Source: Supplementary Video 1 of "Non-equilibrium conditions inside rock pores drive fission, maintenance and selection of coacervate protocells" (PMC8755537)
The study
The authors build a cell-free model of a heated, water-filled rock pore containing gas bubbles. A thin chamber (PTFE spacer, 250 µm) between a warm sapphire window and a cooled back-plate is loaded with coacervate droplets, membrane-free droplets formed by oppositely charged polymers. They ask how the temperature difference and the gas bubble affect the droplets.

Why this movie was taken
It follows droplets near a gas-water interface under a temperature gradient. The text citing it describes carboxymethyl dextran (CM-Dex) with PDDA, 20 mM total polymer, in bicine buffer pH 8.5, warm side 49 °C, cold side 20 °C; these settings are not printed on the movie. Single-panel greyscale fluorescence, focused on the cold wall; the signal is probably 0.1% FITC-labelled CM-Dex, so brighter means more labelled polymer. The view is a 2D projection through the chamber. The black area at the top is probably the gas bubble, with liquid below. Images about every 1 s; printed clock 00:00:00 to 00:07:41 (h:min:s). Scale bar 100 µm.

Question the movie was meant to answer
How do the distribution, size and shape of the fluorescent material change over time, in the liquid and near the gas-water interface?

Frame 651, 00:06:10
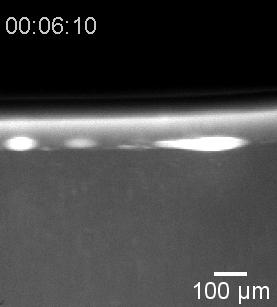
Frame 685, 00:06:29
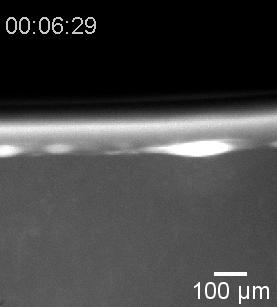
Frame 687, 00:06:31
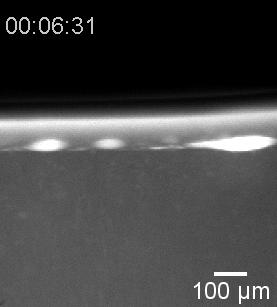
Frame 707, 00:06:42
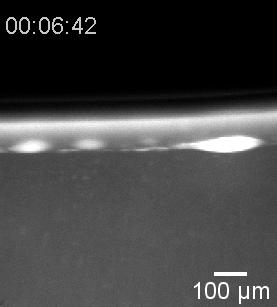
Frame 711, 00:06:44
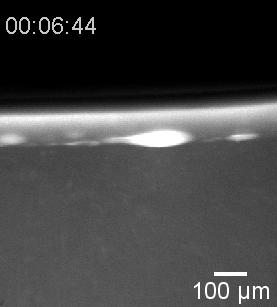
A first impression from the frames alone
The long-lived stretched droplet relaxes rapidly only after the jolt, as if released from a pinned state. Seen: the body stays about 260-280 µm long from 05:52 to 06:10 and shortens only modestly by 06:42. After the 06:43 jolt it shortens to roughly 200 µm by 06:48 and about 180 µm by 07:01, then hardly changes to 07:41. Known: a free liquid body relaxing under interfacial tension should shorten continuously, without waiting for a trigger. Inference: wetting or pinning on the wall or meniscus may have held it stretched, and the jolt freed it. The plateau near 3:1 suggests a static shape set by wetting or confinement rather than ongoing viscous relaxation. The notes describe relaxation but not this change in rate or the plateau.

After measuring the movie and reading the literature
Stretched droplet was already shortening before jolt
One long merged polymer droplet beside a gas bubble had done about half of its rounding-up before the bubble edge jumped once; across that jump its thin tail shortened abruptly, but nothing shows that the droplet had been stuck to a wall.

When coacervate droplets collect beneath a gas bubble they fuse into bodies lying along the meniscus. Here several large droplets join at about 05:25 into one over 300 µm long. The first reader proposed that it stayed stretched, perhaps pinned, until a bubble jolt at 06:43 released it. This is one droplet and one jolt. The decisive tests, a side view and repeated induced jolts, cannot be made from these files, so any cause remains untested.

There is a step. Across the jolt the tail-inclusive length falls about 53 µm and the equivalent-ellipse length about 33 µm; against local trend the latter is larger than any other in the window, though the steps in aspect ratio and in L200 are not. The shape then stays near 3:1.

But the body was not waiting. Aspect ratio falls from 5.5 to 4.2 between about 06:20 and 06:42, 52% of the total change (59% for ellipse length). Its slope is similar before and after the jolt, and the clear change of pace is over 20 s earlier. Thickness is fitted better without a break, whereas length and aspect fit better with one.

The tail behaved differently. It kept nearly its full length until the jolt, with only 20% of the shortening before. Its light then fell 36% between the images either side of the jolt and went on falling for about 15 s, with no matching gain behind it. Retraction into the body fits, but saturation prevents proof. This overturns my first idea that the tail was cut off and left behind.

Pinning to the wall is unlikely: at 06:30 the chain moved about 125 µm with spacing changed by 3 µm or less and no lasting shortening, though stage movement was not excluded. A tail held on the meniscus remains possible. The 06:43 jump also carried the body about 240 µm to a less tilted meniscus; yet neighbours closed up by only 9-12 µm, so compression explains little. Other droplets keep 3.4-4.2:1 shapes, so the plateau is ordinary. In Supplementary Video 2, one of four droplet responses to jolts was a shortening, and only at some thresholds.

The paper reports fusion in 1-10 s, elliptical products and elongation by interface forces. Fig. 3d seems to show this fusion's start, and Supplementary Fig. 2a the same conditions as stills. Pinning that distorts fusion kinetics is known on slides. My reading is ordinary relaxation plus one abrupt tail retraction, of low interest.

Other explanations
1. Depinning, about 0.22, nearly all of it a tail held on the meniscus. For: L200 stayed at 242-258 µm and then fell 53 µm at the jolt; low-tension droplets commonly pin on surfaces (PMC10586374). Against: over half of the body's relaxation came first; at 06:30 the chain moved about 125 µm with spacing changed by 3 µm or less and major axis -7, L200 -1.5 µm, which a wall pin should not allow. Stage movement could not be excluded.

2. Change of viewing angle or focus, about 0.10. For: slope and position changed; edge-to-droplet distance 124 to 112-115 µm; the tail could have moved out of focus. Against: thickness kept rising and tail light went on falling for 15 s.

3. Smooth relaxation with the jolt coincidental, about 0.10. For: thickness is smooth; aspect step is not exceptional against trend. Against: length steps and BIC.

4. Threshold or saturation effect alone, about 0.05. Thresholds exaggerate L200, but summed tail light also drops.

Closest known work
Nearest opened: PMC8755537 (source). Same: droplets at the bubble edge, fusion to ellipses, elongation by interface forces, division by stretching, interface shifts from water precipitation. Left as new: only the relaxation time course of one droplet and the coincidence of one tail shortening with one meniscus jump.

PMC10586374 (opened): low-tension droplets adhere to common surfaces and pinning distorts fusion kinetics on slides. Same idea as the reader's; differs in wall-sessile droplets, no gas meniscus, no jolt.

PMC8514506 (abstract opening only, not opened): fusion time set by viscosity over interfacial tension, modified by shear relaxation; no meniscus.

Searches gave no closer match in titles and openings.

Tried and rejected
Tail cut off and left as a separate droplet, my first reading: tail light fell without a matching gain behind it at the jolt, and the remnant grew only later. Compression along the meniscus as the whole cause: the chain closed by only 9-12 µm. Single exponential decay from 369 s: poor for every measure. Bulk-texture correlation to separate stage from meniscus movement: correlations 0.1-0.3, erratic even in quiet frames, uninformative. Saturated area as volume: A240 drops about 690 to 590 px at the jolt and recovers to about 730, so it cannot show a material balance. Whole-frame tracking was unreliable at large jumps; droplet centroids were used.

